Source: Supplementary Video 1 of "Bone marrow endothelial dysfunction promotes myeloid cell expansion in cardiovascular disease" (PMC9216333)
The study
The authors use mouse models of hypertension, atherosclerosis and myocardial infarction (MI) to ask how these conditions affect bone marrow blood vessels and blood cell production.

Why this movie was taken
It is the control in a set of three. The other two are captioned as day 2 after MI; one is probably from mice also given a VEGFR2-blocking antibody. Skull (calvarial) bone marrow of a living, anaesthetised mouse was imaged by confocal microscopy, in a single plane through the marrow cavity, around an intravenous bolus of fluorescent albumin (albumin-FITC), which labels blood plasma. Colours are not explained; probably grey is the vessel area, segmented from the first image after injection, and green is albumin signal outside it. Single panel. Printed clock 0 to 30 sec; images were acquired every 1.2 s, so the 125 frames may include interpolated ones. Scale bar length not stated. Exact strain not stated.

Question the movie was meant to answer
How does the albumin signal inside and outside the marrow vessels behave over 30 s in a control mouse?

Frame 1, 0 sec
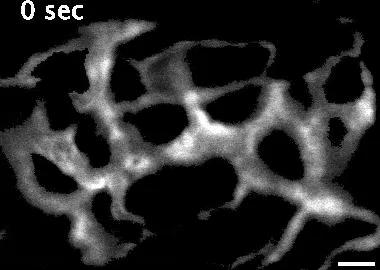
The marrow's blood drains through a net of sinusoids, wide, thin-walled vessels that branch and rejoin around islands of blood-forming tissue. In marrow generally, sinusoidal endothelium is fenestrated, with a discontinuous basement membrane and little pericyte support, so newly made blood cells can enter the circulation; the same design makes the wall fairly permeable to plasma proteins. Albumin, about 66 kDa, normally stays largely in plasma and sustains its oncotic pressure, yet in marrow some escapes even in health. The experiment asks how fast it does so in a control mouse, as a baseline for vessels after MI, where VEGF signalling through VEGFR2 may loosen endothelial junctions.

At clock zero the bolus has already arrived: albumin-FITC fills the connected lumens, including the wide junctions and the narrower branches, some of which may be arterioles, capillaries or sinusoids only grazed by the optical plane. Brightness differs between segments, probably reflecting vessel depth, uneven mixing of tracer and unlabelled blood cells displacing plasma. The enclosed marrow islands are still dark, so no leak is evident yet, although if the vessel area was segmented from this image, their sharp blackness is partly imposed by that mask.

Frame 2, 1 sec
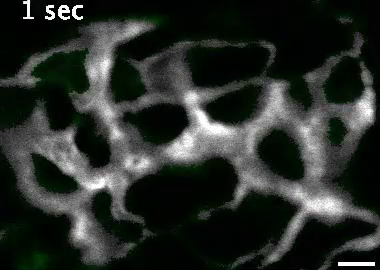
Albumin signal is starting to appear in the tissue spaces between the sinusoids, though only faintly and unevenly. The islands flanking the upper left trunk vessel, and several small ones enclosed by vessels on the right, have brightened most, while the middle of the large central island stays almost black. If this is leak, plasma albumin is crossing the sinusoid wall at some sites sooner than others, probably through junctions or fenestrae, then spreading between the blood-forming cells.

About a second is short for diffusion, and the clearest islands look nearly even from wall to centre. Larger ones, such as the central and oval islands, are instead brighter along their walls than in their middles. Freshly leaked albumin would lie there, but so would blurred light from the neighbouring lumens, and vessels above or below the plane could add more. The stronger patch at the lower left, away from any outlined lumen, could likewise be a vessel filling late.

The vessel pattern is unchanged down to its fine texture, which fits a held first image, so it cannot show how plasma albumin is changing.

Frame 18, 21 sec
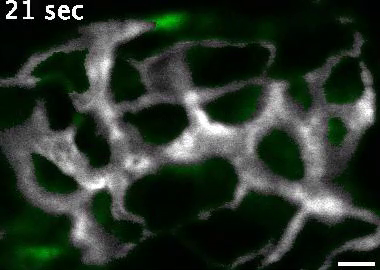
Plasma albumin signal continues to build up outside the segmented sinusoids, gradually over these 20 seconds rather than in a burst, which fits slow passage through the wall, although plasma tracer still building up in vessels at other depths could look similar. Most marrow islands now carry a weak signal. It is clearest in small islands enclosed by vessels, such as those on the right, where much wall surrounds little tissue, although out-of-focus vessel light would also be strongest there. The large central island is brighter beneath the vessel along its upper edge than in its middle. That margin was already there at 1 sec and has since roughly doubled, as expected if albumin enters at the wall and diffuses inward, or if a lumen just outside the mask is filling. Some left-hand islands remain dark, so entry appears uneven.

The strongest rise, at the tip of the upper left trunk, begins within the first seconds, grows about tenfold, and lengthens along the vessel's line. It could be a leaky site, but that compact, elongating shape better fits a lumen that filled after the mask was drawn.

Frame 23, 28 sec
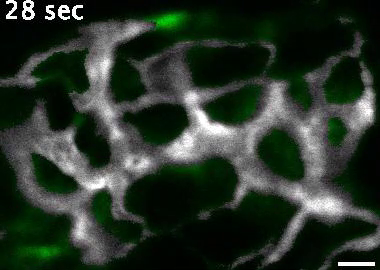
Albumin signal outside the mapped sinusoids keeps rising over these seven seconds, at about four-fifths of its earlier average rate. The oval island and the one below the left-hand junction slow more, to roughly 60 to 65%, while the small enclosed island on the right slows little. The island left of the upper left trunk, among the clearest at 1 sec, stays nearly level.

Steady leak from plasma at constant concentration should keep adding albumin, and most islands behave that way. The modest slowing could mean that plasma tracer is falling as the bolus mixes through the blood, that albumin has begun to drain back, or that part of the earlier rise was blurred light from vessels still filling.

The middle of the large central island remains much darker than its upper margin, so albumin has not evened out across it. The patch at the upper left trunk's tip still brightens more than any island while staying compact, which favours a filling lumen over a spreading leak.

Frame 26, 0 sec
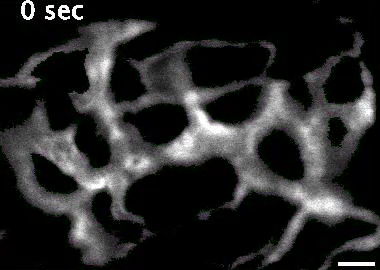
The marrow has not cleared its albumin: the clock has passed 30 sec and returned to zero, so the same recording is starting again. Every tissue island goes black at once, including the bright patch at the upper left trunk's tip, whereas protein in tissue would drain back or wash out slowly and unevenly.

Over the two images before the restart, at 29 and 30 sec, the signal jumps across nearly all the tissue, by about as much as in the previous 27 seconds together. Even the darkest tissue, far from any mapped wall, gains. Albumin crossing sinusoid walls should not speed up so abruptly or reach all places together, so a change in focus or in detected light is more likely than a sudden leak.

Set against the start, the control marrow's change up to 28 sec is a weak, uneven gain outside the mapped sinusoids, compatible with a baseline leak. Albumin inside the vessels remains unmeasured, because their image is held, so permeability cannot be separated from plasma supply here.

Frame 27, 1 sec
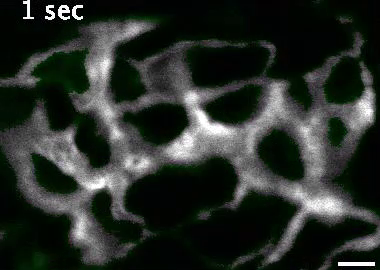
This is the first second of the same recording replayed, so it adds no independent evidence of leak. The same marrow islands gain weak albumin signal: those beside the upper left trunk, small enclosed ones on the right, and the patch at the lower left.

The island left of the trunk is informative because it opens downward into a nearly black area with no mapped vessel between them. The signal fades across this opening, while within the island it looks fairly even. Albumin entering through the trunk wall should be strongest beside that wall, so blurred light from a vessel above or below the plane probably contributes, although local leak with slow spread through packed cells remains possible.

With images 1.2 s apart, this rise may be a single acquisition step. If the time-zero image was blanked or subtracted outside the vessels, some of the light could already have been there, so my earlier reading of this step as albumin starting to appear is insecure, and it cannot give a leak rate.

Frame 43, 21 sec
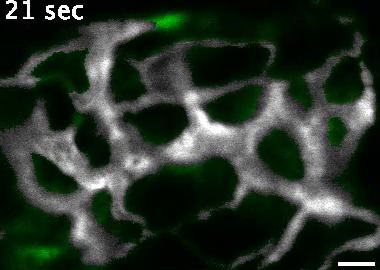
Albumin signal outside the mapped sinusoids climbs gradually again, as it must in a replay, so this adds detail rather than a second measurement. The island below the bright left-hand junction gains signal fairly evenly, which fits slow leak or blurred vessel light.

Some of the gain is probably plasma still inside vessels. A small spot in the narrow gap between two left-hand sinusoids strengthens but stays compact, and by 21 sec a faint curved strand crosses the opening below the island left of the trunk. Both look like fine vessels missed by the mask. That weakens my argument that no vessel lay across this opening.

At 5 sec, a horizontal band flashes at the lower end of a left-hand island and is gone by 7 sec. Leaked albumin should not clear so fast; brief tissue movement, shifting the neighbouring lumen past its fixed outline, is more likely.

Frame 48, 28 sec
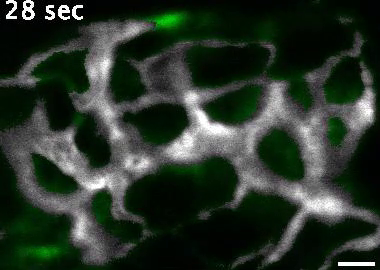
Albumin signal outside the mapped sinusoids again rises slowly over these seven seconds. Because this is the same recording, it repeats the earlier climb without testing it. The small enclosed islands and the island below the left-hand junction gain most among the tissue islands, the pocket below the island left of the trunk stays very dark, and the patch at the upper left trunk's tip brightens but stays compact, as a plasma-filled lumen would.

The one abrupt change is brief. At 26 sec, a thin rim of albumin signal appears along the upper edge of the slender vessel right of centre and over the blunt top of the upright sinusoid beside it, and most of it is gone by 28 sec. Leaking albumin should accumulate or spread inward, so the tissue probably shifted slightly, perhaps with breathing, carrying plasma-filled lumens past their fixed outlines, as I suggested for the 5 sec flash. Since such a mismatch can mimic leak at a vessel wall, the lasting bright margin of the large central island may also be partly lumen missed by the mask.

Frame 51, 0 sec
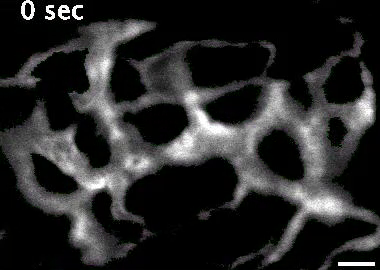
The marrow has not cleared its albumin; the recording has looped again, and every tissue island returns to black in one step, as it did at the first restart.

Before that, the islands brighten sharply at 29 sec and more at 30 sec. The rise is almost even from wall to centre in the oval island ringed by sinusoids, and it also reaches the large central island, the tissue below it and the dark slender island between the left-hand sinusoids. Albumin newly crossing sinusoid walls should appear first beside them, so a rise this widespread and even within about two seconds is more likely blurred vessel light after a focus change, or a change in detection. The replay cannot show whether it would have lasted.

For this control mouse, the safest reading remains a weak, uneven gain outside the mapped sinusoids up to 28 sec. How much is true leak stays unresolved, because plasma albumin inside the vessels is never shown changing.

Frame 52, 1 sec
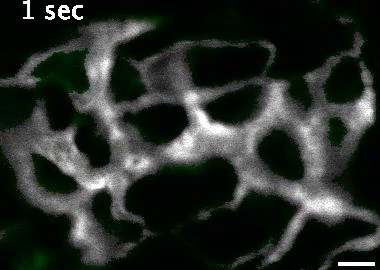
This is the first second of the same recording on its third pass, so the marrow offers no new measure of leak: albumin signal again steps up faintly in the islands beside the upper left trunk, the small enclosed ones on the right and the patch at the lower left.

Two details still help. The slender island between the left-hand sinusoids is about twice as bright along its walls as in its middle, and so are the oval island and those beside the central junction. Sideways blur from the plasma-filled lumens would produce this at once, though albumin just outside the walls would look the same. The islands beside the trunk are more even, so they more likely receive light from vessels at other depths, or carry tissue background. The upper margin of the large central island is also faintly brighter, as is the compact spot in the narrow gap above the slender island. Their early, fixed position fits lumen just outside the mask, though rapid local leak remains possible.

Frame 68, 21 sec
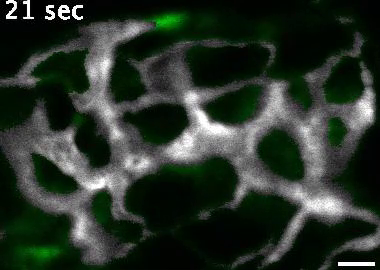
Albumin signal outside the mapped sinusoids makes the same slow climb on this third pass, so only its pattern adds anything. Some islands gain unevenly. The one just right of the central junction brightens more toward its right-hand sinusoid. In the large central island, a margin that was narrow at 1 sec becomes a broader faint glow across its upper right by 21 sec. A fixed sliver of unmapped lumen would not broaden, so my last reading of that margin is incomplete: albumin entering at one wall and spreading is possible, as is blur from a sloping vessel at another depth.

The 5 sec flash is straight-edged and seems matched by a fainter band at the same level in the oval island. In a line-scanned image, that favours brief tissue movement while those lines were recorded over local leak.

The trunk-tip patch keeps brightening while staying compact, as a filling lumen would.

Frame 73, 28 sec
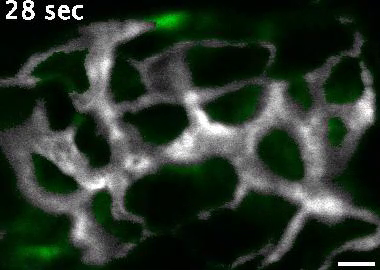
Albumin signal outside the mapped sinusoids keeps creeping up over these seven seconds, as on earlier passes, so the control marrow gives no new evidence of leak. The island just right of the central junction stays brighter toward its right-hand sinusoid, but its two sides now gain about equally. The glow across the upper right of the large central island gains a little without clearly widening. Albumin still entering at one wall should keep steepening such a pattern, whereas entry from above or below, or light from a sloping vessel, could add evenly. Slow diffusion among packed cells could also even out new albumin over so short a time, so the source stays open.

The brief rim at 26 sec lies on the upper sides of both the slender vessel and the upright sinusoid. Leak has no reason to choose the same side of two vessels and then vanish, whereas a small tissue shift would expose both plasma-filled lumens in that direction.

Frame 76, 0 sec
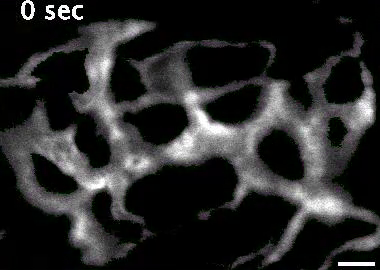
The marrow has not cleared its albumin: the same recording restarts, and every tissue island goes black in one step, as at both earlier restarts.

The last two seconds before it deserve a second look. The oval island ringed by sinusoids brightens strongly at 29 sec and again at 30 sec, and it is not alone. The large central island, the tissue below it, the slender left-hand island and even the darkest pocket all gain by similar amounts, while the trunk-tip patch gains more. A rise that lifts nearly all the tissue together, dark or bright, is what a change in detected light or in stray background would give. A focus shift bringing in light from vessels at other depths could also contribute, since brighter islands gain somewhat more than dark ones. Late albumin entry across the walls is unlikely to act everywhere at once, but the recording ends before showing whether the rise lasts.

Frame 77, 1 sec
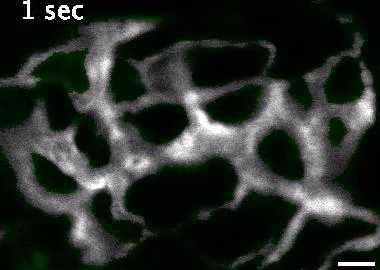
The marrow's first second is replayed for a fourth time, so the same faint albumin step outside the mapped sinusoids is not new evidence of leak.

Its evenness can be weighed against diffusion, however. Free albumin in water spreads only about 10 µm in a second, and less among packed cells. Mouse calvarial sinusoids are about 20 µm wide, ranging from 14 to 28 µm (PMC7156750), so the island left of the trunk, about twice the trunk's width, is probably 40 µm or more across. Albumin crossing only its bordering walls could hardly fill it evenly by 1 sec, yet its signal is fairly uniform. Below its opening, a pocket stays much darker between this island and fainter tissue farther left.

Blurred light from plasma in vessels at another depth, or signal present before the first image, therefore explains this early step better than leak does, making the rapid local leak I left open less likely. Leak from walls just above or below the plane could still contribute, and the slower later climb is not excluded as leak.

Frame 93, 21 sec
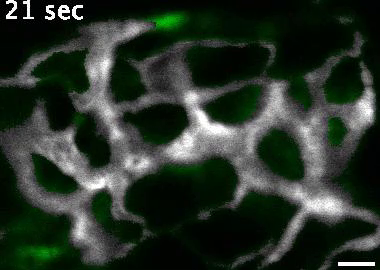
Albumin signal outside the mapped sinusoids makes the same slow climb on this fourth pass, so only timing and diffusion add anything. The lower-left patch gains most by about 15 sec and then nearly levels off, while the patch at the trunk's tip is still brightening at 21 sec. If both are lumens outside the mask, plasma tracer is probably filling them at different rates.

My diffusion argument against leak at 1 sec does not carry over to 21 sec. In 20 seconds albumin could spread perhaps 20 to 30 µm even among packed cells, so the fairly even gain in the small right-hand island and the one below the left-hand junction is compatible with leak as well as blur. The slender left-hand island gains too, but only about a fifth as much as the island below the left-hand junction, and it stays brighter along its walls. Less albumin may enter there, or fewer vessels may lie above and below it.

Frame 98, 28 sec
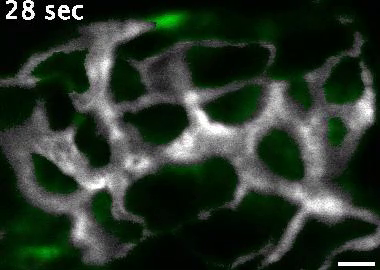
The control marrow shows the same continued slow rise on this fourth pass, so there is no new evidence of leak: albumin signal in most islands between the sinusoids gains further from 21 to 28 sec.

The useful comparison is with the two compact patches, which are probably plasma-filled lumens outside the mask. The lower-left patch has been nearly level since about 15 sec, whereas the patch at the upper left trunk's tip is still brightening, though at about half its earlier average rate. If plasma tracer has levelled off in some vessels, blurred light from those vessels should level off too, while albumin leaking from them should keep accumulating in tissue. Many islands keep rising, which leaves room for slow leak. Because the tip patch is rising as well, late-filling vessels at other depths could still account for part of the gain, so the comparison does not settle the source.

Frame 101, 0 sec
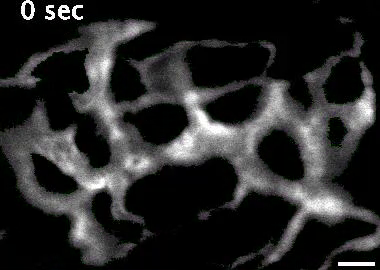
The marrow has not cleared its albumin: the same recording restarts, and every tissue island goes black in one step, as before.

The late rise just before it can be tested against diffusion. Between 28 and 30 sec the large central island brightens throughout its interior, as do the oval island and the tissue below. The central island's middle lies about one sinusoid's width from the walls bordering it, probably 20 µm or more, too far for newly leaked albumin to travel evenly among packed cells in two seconds. Late entry across the walls seen in this plane therefore cannot explain the rise.

A surge in plasma tracer is also a poor explanation, because the lower-left patch, probably a lumen, gains no more than the dark tissue around it, although the trunk-tip patch does rise further. A change in focus or in detected light across the whole plane fits better. Leak from vessels just above or below the plane cannot be excluded, but it would have to start everywhere together.

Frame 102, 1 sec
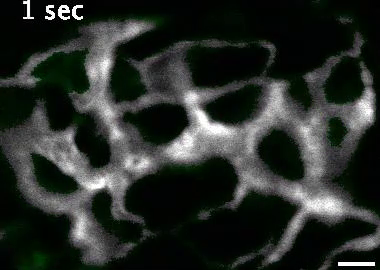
The control marrow's first second is replayed for a fifth time, so the faint albumin step outside the mapped sinusoids again gives no new evidence of leak.

One comparison helps locate its source. The broad left-hand sinusoid borders two islands: the enclosed one on its lower side and the slender one on its other side. The enclosed one is only slightly brighter, and both are brighter along their walls than in their middles. This similarity on the two sides of one vessel fits sideways blur from its plasma, or signal just outside its wall, more than a wall that leaks on one side.

The island left of the upper left trunk is about twice as bright as either and more even, so it probably receives additional light from vessels at another depth or from tissue background. The dark pocket below it may simply admit little albumin, for example if it is filled by bone, a fat cell or very tightly packed cells, none of which is labelled here.

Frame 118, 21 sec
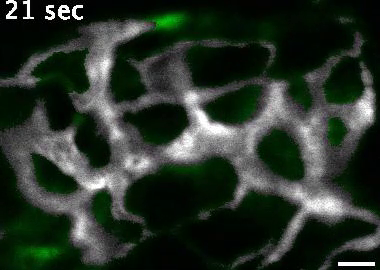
Albumin signal outside the mapped sinusoids repeats its slow climb on this fifth pass, so there is no new measure of leak, but the early step and the later climb do not share one pattern. The two islands flanking the upper left trunk are among the clearest at 1 sec, yet by 21 sec the one on its left has gained nothing and the one on its right only a little. The island just right of the central junction starts fainter than either and nearly triples, and the one below the left-hand junction also nearly triples.

If all this were blur from plasma rising in step everywhere, each island should grow in proportion to its early signal. The mismatch suggests at least two contributions, probably vessel light or background already present early, then slower albumin entry or later-filling vessels at other depths. The two compact patches also brighten on different schedules, so uneven filling could explain it without leak.

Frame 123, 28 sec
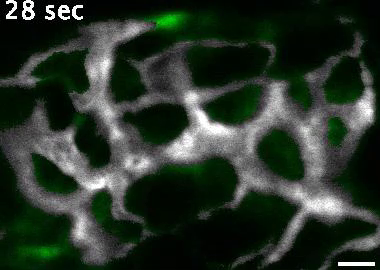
The control marrow keeps gaining albumin signal slowly on this fifth pass, so there is no new evidence of leak. The late-climbing islands, just right of the central junction and below the left-hand junction, are still rising from 21 to 28 sec, at about two-thirds or less of their earlier rates. Slow, continuing albumin entry into these islands would look like this, with plasma tracer falling or some albumin draining back to explain the slowing. Light from vessels that are still filling at other depths remains an alternative.

A very faint oblique strand below the large central island weakens at 25 sec, returns at 26 sec and fades again by 28 sec. Leaked albumin would hardly come and go so fast and would not be expected to form a line, so this is probably plasma in a fine vessel moving in and out of the focal plane. With the brief rim at 26 sec, it suggests the tissue is shifting slightly during these seconds.

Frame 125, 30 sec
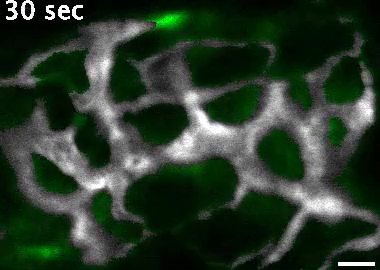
The control marrow ends its 30 s with an abrupt gain in albumin signal outside the mapped sinusoids, about as large in two seconds as the whole climb from 1 to 28 sec. As the same late rise seen on earlier passes, it gives no independent measure of leak. Nearly all the tissue brightens at 29 and 30 sec, including the slender left-hand island and the dark tissue below the central island's lower opening, and brighter islands gain only somewhat more. So broad and sudden a rise argues against new albumin crossing the bordering walls and favours a change in detected light, a focus shift, or both.

Overall, the useful evidence is the slow climb up to 28 sec. The nearest thing to a local leak is the glow that broadens across the upper right of the central island and the brighter right side of the junction island. The weak island signal probably mixes slow baseline leak with light from vessels at other depths. Comparison with the post-MI mice would need plasma albumin measured inside the vessels too, and the held vessel image hides it.

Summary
Marrow sinusoids form a branching, thin-walled net around islands of blood-forming tissue. In other work on healthy mouse marrow, 40 and 70 kDa dextrans leak readily from these vessels but not from skin vessels (PMC12625855), so some albumin escape is expected. At 0 sec albumin-FITC already fills the mapped sinusoids, while the islands are black, probably because the first image is masked. At 1 sec a faint signal steps up everywhere and is then flat to 2 sec, as also happens in the two companion movies, so it is probably mostly blurred vessel light or existing background. From 1 to 28 sec many islands brighten slowly and unevenly, slowing only modestly after 21 sec, compatible with slow leak. Two compact patches, at the upper left trunk's tip and at the lower left, brighten much more, probably as plasma-filled lumens outside the mask. From 28 to 30 sec nearly all the tissue brightens abruptly, by as much as in the previous 27 seconds, probably through a change in detected light or focus. Later returns to zero replay the same recording and add no independent evidence.

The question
Partly. Outside the mapped sinusoids, albumin signal shows a faint step at 1 sec, a gradual climb that continues to 28 sec, and an abrupt, widespread rise at 29 and 30 sec that should not be counted as leak. The islands stay dim, which fits a slow baseline leak in this control mouse. The movie does not show how much of the gain is albumin in tissue, because out-of-plane vessels, unmapped lumens and tissue movement may contribute. Albumin inside the vessels cannot be followed: their texture is essentially unchanged from 0 to 30 sec, as expected of a held first image. A permeability value, or any difference from post-MI mice, cannot be drawn from this movie alone.

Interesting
Neighbouring islands differ. The island left of the upper left trunk is among the brightest at 1 sec and then stays level to 28 sec, while the island below the left-hand junction starts fainter and roughly triples. Wall permeability, fluid space or vessels at other depths could differ. The pattern is clear, its cause uncertain; z-stacks with endothelial, bone and fat labels, plus a large dextran that leaks less, would help.

The island just right of the central junction starts faint and by 21 sec is brighter toward its right-hand sinusoid. This could mark a locally leaky wall, or a sloping vessel below. My confidence in leak is low; longer 3D imaging, with the tracer cleared from plasma, would show whether signal remains in tissue. Junction staining of the same site could follow.

The lower-left patch is nearly level by 15 sec, while the trunk-tip patch keeps brightening and lengthens along the vessel's line, suggesting that separate vessels receive plasma at different times. I am moderately confident they are lumens; an endothelial label and tracking of labelled red cells would test this and measure flow.

